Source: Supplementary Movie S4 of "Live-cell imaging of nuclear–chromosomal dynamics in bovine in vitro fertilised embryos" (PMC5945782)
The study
Lipid-rich, dark cytoplasm hides the nuclei of bovine embryos in visible light. The authors inject fertilised bovine oocytes with mRNA for fluorescent markers, film them for 8 days by confocal microscopy, and ask how nuclear and chromosomal behaviour relates to development in culture.

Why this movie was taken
It is an example of the imaging method on an IVF embryo, with no drug treatment described. Red is histone H2B-mCherry (nuclei/chromosomes); green is EGFP-α-tubulin (microtubules). The upper panel is a transmitted-light view and the lower panel the merged fluorescence of the same field; parts of neighbouring embryos show at the edges. Stacks of 31 planes over 150 µm were taken every 10 min from the one-cell stage; the fluorescence is probably a maximum projection. The printed clock (h:min) runs from 12:00 to 191:20, probably counted from insemination. The file repeats frames, so distinct frames may be about 30 min apart. No scale bar.

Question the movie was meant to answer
How do the nuclei, chromosomes and microtubules of a bovine embryo behave over 8 days of culture, and how does the embryo develop?

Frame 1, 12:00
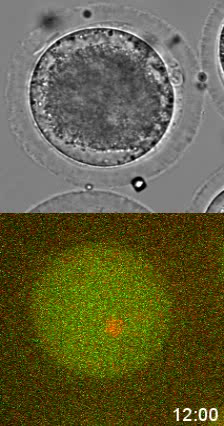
This is a one-cell bovine embryo, a large fertilised egg inside its glycoprotein shell, the zona pellucida. A small body in the narrow space beneath the zona is probably a polar body, the discarded product of meiosis. Dense lipid stores darken the cytoplasm, leaving a paler rim and hiding any nucleus in transmitted light. In cattle, the egg and sperm genomes normally form separate pronuclei that replicate their DNA and come together, with microtubules organised largely around the sperm-derived centrosome. The zygote then cleaves without growing, living on maternal RNA and protein until its own genome takes over at about the 8- to 16-cell stage, before compaction and blastocyst formation. H2B-mCherry and EGFP-α-tubulin will show whether chromosomes separate cleanly at each division and how that relates to development.

At 12:00 the zygote is undivided and apparently in interphase. H2B marks one compact patch inside the cytoplasm, most likely a pronucleus; two overlapping in projection, or a second still too dim, cannot be excluded. Tubulin is spread through the cytoplasm with no visible spindle or aster. Both signals barely exceed the noise, probably because the injected mRNAs have only begun to be translated.

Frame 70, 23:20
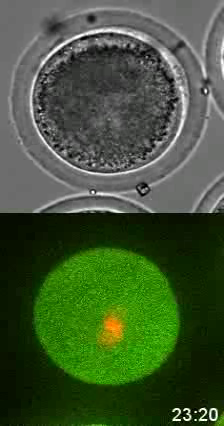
The zygote stays in its first interphase while its two parental genomes come to lie side by side, probably as two pronuclei. Beside the compact H2B patch of 12:00, a second, fainter patch appears by about 12:40 to 13:20, clearly apart from it. The pair then forms one elongated two-lobed mass by about 15:20 to 16:00, as expected when pronuclei meet near the cell centre. In projection, a change in depth could account for part of the approach. Bovine zygotes are about 120 µm wide and their pronuclei often fail to meet completely (PMC8563290), so close apposition here is not trivial. H2B stays diffuse, so the chromatin has not condensed, and in bovine zygotes DNA replication usually falls within this window. From about 18:00 the pair swings from lying crosswise to nearly upright. Pronuclei may be turning around each other, or the whole egg may be rolling within the zona; the fading of the polar body from view would fit rolling.

Translation of the injected mRNAs now lifts both markers well above noise. Tubulin remains spread through the cytoplasm with no spindle, and unpolymerised tubulin probably hides any aster. The dark, lipid-rich cytoplasm spreads toward the cortex and thins the pale rim, suggesting organelles are redistributing.

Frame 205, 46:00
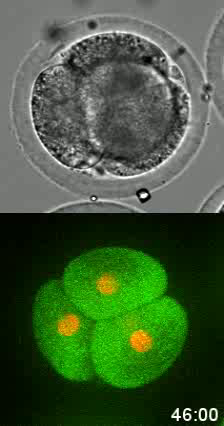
The embryo completes its first two mitoses, cutting the same cytoplasm into smaller blastomeres without growing. At 27:40 to 28:20 chromatin condenses into separate threads across the whole pronuclear area, so both parental sets probably enter mitosis together. From 28:40 to 29:40 H2B is one tight mass overlapped by concentrated tubulin, this embryo's first visible spindle. Two compact H2B masses separate at 30:00 with nothing obvious between them, and a furrow divides the cell by 30:20. This two-way split is what a bipolar spindle should give.

The second cleavage follows about 12 hours later, slightly out of step. One cell has a chromosome plate at 40:40 and two masses at 41:40; the other divides by 42:00. The second mass in that cell is small and dim, probably because it lies deeper, and persists as a faint H2B patch beside its sister's nucleus. A fourth cell therefore very probably lies beneath the three in view.

Daughter nuclei are small after each division and enlarge over the next few hours, as expected when chromatin decondenses and the new envelope imports proteins. No micronuclei or lagging chromatin are evident in the masses that can be resolved. Tubulin is otherwise largely cytoplasmic. Small bodies in the clefts may be cytoplasmic fragments or a polar body.

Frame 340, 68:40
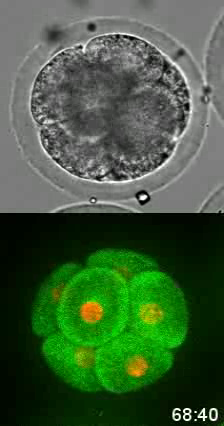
The embryo completes its third cleavage between 50:00 and 51:20, then enters a much longer interphase. Divisions are slightly out of step: two visible blastomeres condense their chromosomes from 49:00 and separate them by 50:00. The third still has a round nucleus at 49:40, holds a tight H2B mass within concentrated tubulin at 50:20 to 50:40, and separates it at 51:00. A spindle stands out from the cytoplasmic tubulin only in this cell.

Each visible mother yields two daughters, so six cells are visible by 53:20, each with one nucleus and no obvious micronuclei. The faint fourth nucleus was still detectable near 50:00, so the embryo probably has eight cells, with two hidden beneath.

None of the visible cells divides over the next 15 hours, whereas the preceding cycle lasted only about 8 to 9 hours. The nearest nucleus gains roughly a quarter in projected area by 68:40, consistent with chromatin decondensation and growth. In cattle, embryos that pause in the fourth cycle stay there about 41 hours on average (PMC3348877). The embryo's genome takes over around this stage, which probably explains the pause, although these markers do not report transcription. The cells still bulge separately, so compaction has not begun.

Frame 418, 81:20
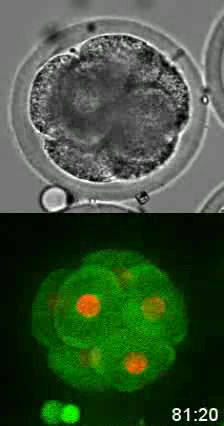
The embryo holds its long interphase: none of the six visible blastomeres has divided since 53:20, about 28 hours, well beyond the preceding cycle. Each keeps one round, smooth-edged nucleus without condensed chromosomes, fragmentation or obvious micronuclei, so the cells look intact rather than stuck in mitosis. A long fourth cycle is usual in cattle as the embryonic genome takes over, but these frames cannot yet separate that pause from developmental arrest.

The brightest nuclei grow only slightly if at all, while the rear ones fade, probably because they lie deeper. In the nearest blastomere a pale disc ringed by dark cytoplasm becomes clearer at the nuclear position, suggesting that lipid and organelles cluster around the nucleus.

Blastomeres shift and overlap more, perhaps early flattening, but clefts remain, so the embryo has not compacted. Tubulin shows no spindle; its abrupt final dimming coincides with a bright body outside the zona and may be display rescaling.

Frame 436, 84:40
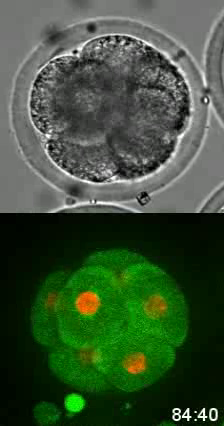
The embryo is still in its long interphase: none of the six visible blastomeres has divided since 53:20, now about 31 hours. Each still has a single nucleus without condensed chromosomes, and tubulin stays cytoplasmic with no spindle, so no visible cell is entering mitosis.

The two brightest nuclei change little in size or in H2B texture. Momentary patches and uneven outlines in the lower one come and go from frame to frame and stay within the variation seen earlier in this interphase, so they are not evidence of chromatin reorganisation. In cattle, active nucleoli, which contain relatively little chromatin, form as embryonic transcription begins, but without a nucleolar or RNA marker these frames cannot show whether that is happening. Arrest is not excluded.

The blastomeres keep adjusting against one another: the nearest cell broadens slightly and its contact with the cell below becomes straighter. Its neighbours still bulge, so this is slow repacking or shape change, not compaction.

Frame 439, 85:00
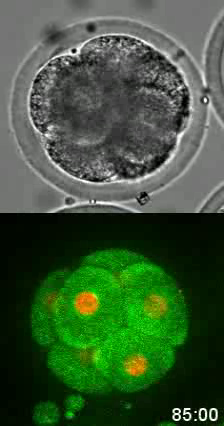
The embryo stays in its long interphase, with no visible division, nuclear envelope breakdown or spindle in these 20 minutes. The six visible blastomeres keep their places and their single nuclei, so nothing here distinguishes a normal lengthened fourth cycle from arrest.

The brightest nucleus has a faintly paler centre that could be a nucleolus, but it is too weak to count as evidence of genome activation.

Tubulin brightens across all the blastomeres at once, by about a quarter, just as the very bright body outside them breaks into smaller, dimmer pieces. The signal returns to the level it had before that body appeared at 81:00. A simultaneous rise this fast is unlikely to be new protein or microtubule assembly, so the display almost certainly rescales to that body. Clefts between cells persist, so compaction has not begun.

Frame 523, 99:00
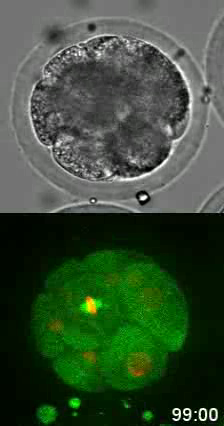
The embryo ends its long interphase and begins its fourth cleavage, so developmental arrest is now excluded for the dividing cells. The uppermost blastomere goes first: its H2B condenses into a bright bar at 95:40 to 96:00 and is two small masses at 96:20, about 46 hours after its own birth at 50:00. The cell at the opposite side from the right-hand blastomeres follows, with a chromosome plate at 97:40 to 98:00 and two separated masses at 98:20.

The nearest blastomere keeps a round nucleus through 98:20. Its H2B is a compact mass on a tubulin spindle at 98:40, and by 99:00 two tubulin poles flank a tight plate with no obvious stray chromosomes, so it moves from an intact-looking nucleus to metaphase within about 40 minutes. Its cytoplasm looks darker than its neighbours', perhaps partly because tubulin enters the spindle; the embryo-wide dimming is probably display rescaling. The nucleus of the cell below it shrinks after 98:20, so that cell is probably entering mitosis too.

The two right-hand cells remain in interphase, so division is asynchronous. In cattle, passing this stage generally requires embryonic transcription, which probably has begun. Compaction has not.

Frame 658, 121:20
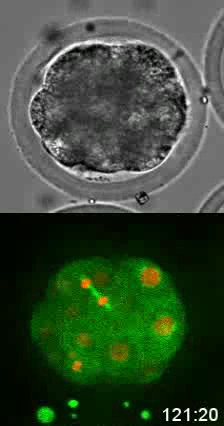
The embryo completes its fourth cleavage in all the cells that can be followed, begins compacting, and enters its fifth. The 99:00 metaphase cell separates its chromosomes by 99:20, with a tubulin bundle bridging the daughters, and the cell below it divides at 99:40. The lower right-hand blastomere follows at 101:20. The upper right-hand one is last, with a metaphase spindle at 107:00 to 107:20 and separated masses at 107:40. The six visible cells thus leave cycles of about 46 to 57 hours over some 11 hours.

Between about 108:00 and 116:00 the blastomeres flatten against one another and the embryo narrows by about 5%. Their boundaries fade in the tubulin signal and the outline smooths and pulls away from the zona, though shallow clefts remain. In mammalian embryos, cadherin adhesion and cortical actomyosin tension drive this; neither is labelled here.

The fifth cleavage starts near 118:20 to 118:40. The two daughters of the 99:00 metaphase cell divide at 119:20 and 121:20, after cycles of 20 and 22 hours, less than half the previous one. At 121:20 the second is in late anaphase or telophase, with a tubulin bundle linking two compact H2B masses and no obvious chromatin between them. A small bright H2B body in the lower left follows a metaphase there at 120:40 to 121:00, so it is a recent division. Roughly a dozen nuclei are visible, consistent with an early morula.

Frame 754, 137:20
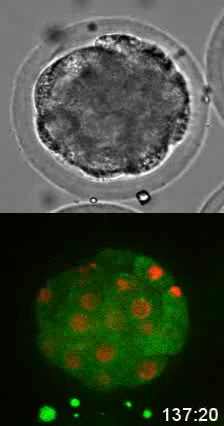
The embryo continues its fifth cleavage cell by cell while most of it stays compacted. The daughters of the 121:20 division have round, separate nuclei by 124:00, so that segregation looks clean. Another cell forms a metaphase spindle at 123:20 to 123:40 and leaves two nuclei by about 125:20. The two large-nucleus cells on the right follow: one has a plate at 128:40 and separated masses at 129:20, the other at 130:40 and 131:20. Each leaves a curved tubulin bridge, probably a midbody remnant, for an hour or more. These cycles lasted roughly 20 to 24 hours. One further cell shows a pair of small masses at 137:00.

From 134:00, three to five hours after those two mitoses, cells on that side bulge with distinct boundaries, as if loosened from the compacted mass. Two of their nuclei had already rounded up and enlarged in interphase. They then move to the outer margin and shrink, one to half its area by 136:20, while H2B stays intensely bright and no spindle forms. This favours early pyknosis over mitosis, although squeezing of the nuclei could contribute. In human embryos, cells left out at the morula stage often have abnormal chromosome sets (PMC5575028); nothing here shows the cause. About 15 nuclei are visible, but no blastocoel. Tubulin dims, perhaps because its injected mRNA is decaying, though display changes are possible.

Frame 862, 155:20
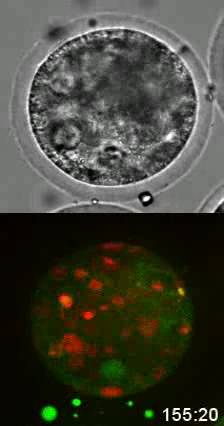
The embryo becomes a blastocyst: its outer cells now appear to seal and pump fluid inward. The sixth cleavage runs first. A daughter of the 121:20 division has a metaphase spindle at 137:40 and two masses at 138:00, a cycle of about 17 hours, and other cells divide close by in time. Metaphases follow at 140:40 and 141:40 to 142:00, the latter leaving a tubulin bridge, probably a midbody remnant. From about 143:00 pale spaces open among the cells and the embryo widens by roughly a tenth by 146:20. It shrinks by about a tenth between 147:00 and 148:40, exposing a wedge of cells or fragments under the zona, stays small until about 150:00, then slowly refills and fits the zona again at 155:20. This suggests a leak and reseal of an early blastocoel. In mammalian embryos, sodium pumping draws in water behind tight junctions. Edge-on, flattened nuclei at the margin fit stretched trophectoderm; an inner cell mass is not yet distinct.

Roughly 25 nuclei are visible. The two compact marginal nuclei never decondense or divide: one breaks up beside small specks between 144:00 and 147:40, and the other dims after about 153:00, which favours cell death. A tubulin-rich crescent on that margin rounds up by 148:00 into a body without a clear nucleus and fades from 153:00. A second such body appears deeper by 153:40 while the first is still visible, so there are two. They may be excluded cells or fragments.

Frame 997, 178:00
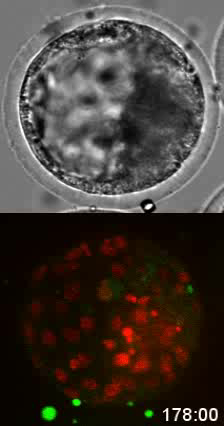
The embryo matures from an unstable early blastocyst into an expanding one by a saw-tooth of slow filling and fast loss, with a fluid cavity finally on one side and a dense cell mass opposite. At 156:00 it fills the zona; by 156:20 it has lost about a tenth of its diameter, roughly a quarter of its volume, and leaves a gap beneath the zona. Weaker dips follow near 158:40 and 162:20. It refills by 166:40 with a pale cavity opening, drops about 7% by 167:20 and about 6% after 169:40, then widens to a peak at 176:40 with a thinner, stretched zona. By 177:00 it again loses about a tenth, and at 178:00 it has only begun to refill. Ion pumping probably drives the slow phases; losses within 20 minutes point to a junctional leak or cortical contraction. Two cells finish mitosis at 156:00 and others divide around 170:00, but no mitosis stands out before 167:20, so that link is unproven.

Widely spaced H2B nuclei line the cavity, as expected for trophectoderm. The dark mass with crowded, brighter nuclei is probably the inner cell mass, although overlap adds brightness and lineage is unlabelled. Nearly 50 nuclei are visible at the larger sizes. Compact H2B overlapping tubulin at 161:20 and 169:20 to 170:40 marks mitoses. Smaller bright bodies could be apoptotic fragments. A round, dark, tubulin-rich body projects over the cavity from about 171:20; it may be an excluded cell or fragment, but it cannot be traced to the earlier ones.

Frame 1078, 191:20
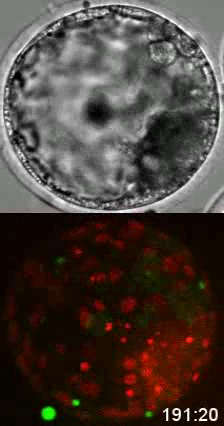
The embryo becomes an expanded blastocyst, still inside its zona at day 8. Fluid pumping widens it by about 15% between 178:00 and 185:40 and thins the zona. At 186:00, within 20 minutes, it loses almost a tenth of its diameter and pulls away from the zona, then refills over about four hours to near its earlier size by 190:00. Fast loss followed by slow refilling fits a sudden leak or contraction better than weaker pumping. At 191:20 the embryo is at or near its largest, so hatching has probably been approached but not begun.

The cavity spreads as the dense cell mass draws into a sharper-edged cluster on one side, strengthening its identification as inner cell mass. Trophectoderm nuclei spread around a thinning wall. Bar-shaped H2B plates at the inner cell mass at 184:00 to 184:40 look like metaphases. Over the cavity, a plate present from 188:00 splits into two masses at 190:00, and a second one nearby, seen from 189:20, is replaced by small paired bodies by 191:00, so cells in both regions probably keep dividing. Some small bright H2B bodies at 191:20 are therefore recent daughters; others could be apoptotic nuclei.

The round, tubulin-containing body persists without an evident H2B nucleus of its own or division, favouring an excluded, non-participating cell or enucleate fragment.

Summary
The embryo divides a large, lipid-rich egg into smaller cells without growing, then joins those cells into an epithelium that pumps fluid. H2B showed two patches, probably pronuclei, coming together by about 16:00 and condensing at 27:40–28:20. Visible chromosome separations followed at 30:00, at 41:40–42:00 and at 50:00–51:00. Six cells were then visible, and two more were very probably hidden. These six next divided 46 to 57 hours after their birth. In cattle, such a pause lasts about 41 hours on average when it falls in the fourth cycle (PMC3348877) and accompanies activation of the embryonic genome, which was not measured here.

The fourth cleavage ran cell by cell from 96:20 to 107:40. The blastomeres flattened together between about 108:00 and 116:00, fifth-cycle divisions ran from about 118:40 to at least 131:20, and the sixth cycle ended in the first followed cell at 138:00. Fluid spaces opened from about 143:00. The embryo then filled slowly and collapsed repeatedly. By 191:20, stretched, probable trophectoderm surrounded the cavity, with a compact, probable inner cell mass on one side. The embryo remained inside its thinned zona.

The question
The movie answers the question well for this embryo, which develops from one cell to an expanded blastocyst (12:00, 68:40, 137:20, 191:20). Its early mitoses are visible: chromatin condenses, a plate forms with concentrated tubulin (28:40–29:40, 50:20–50:40, 99:00), and two compact masses separate. A late-anaphase or telophase bundle appears at 121:20, and probable midbody bridges follow the divisions of 129:20, 131:20 and 142:20. The first division gives two H2B masses and two cells, unlike the direct cleavage into several cells in the paper's Movie S2. No obvious lagging chromatin or micronuclei appeared in the divisions that could be assessed.

Projection overlaps nuclei, one cell of the four and its daughters stayed mostly hidden, and plates last only one or a few images, so small segregation errors cannot be excluded. Early asters and interphase microtubules remain unresolved. One embryo cannot show how chromosome behaviour relates to developmental success.

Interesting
First, visible blastomeres left the long fourth cycle over about 11 hours, although they entered it within about one. Single-cell RNA profiles also suggest that bovine blastomeres develop out of step at this stage (PMC5840315). The spread is well supported; a link to transcriptional competence is a guess. Live cell-cycle and nascent-RNA reporters in tracked blastomeres could test it, alongside reversible transcription inhibition.

Second, the blastocyst lost volume and slowly refilled several times: over less than two hours from 147:00, then within about 20 to 40 minutes at 156:20, 167:20, 177:00 and 186:00, losing about 7 to 11% of its diameter each time. I am confident of the volume changes, but not whether junctional leakage, cortical contraction or mitosis caused them. In human blastocysts, repeated collapse is associated with poorer outcome and its mechanism is unclear (PMC10546075). Fluorescent dextran entry, junction and myosin reporters, and cavity pressure measurements would help separate these.

Third, cells bulged from the morula at 134:00, a few hours after two apparently clean mitoses. Two of their nuclei shrank to about half their area, stayed bright, and never divided; one broke up by 147:40. A tubulin-rich cell at the same margin later rounded up without an evident nucleus. The embryo may exclude and lose damaged cells before and during cavitation. The evidence is good for non-participating cells and moderate for death, but abnormal chromosomes were not measured, and the round body over the later cavity cannot be traced to these cells. Lineage tracking, caspase and membrane reporters, and sequencing of recovered bodies would test this.

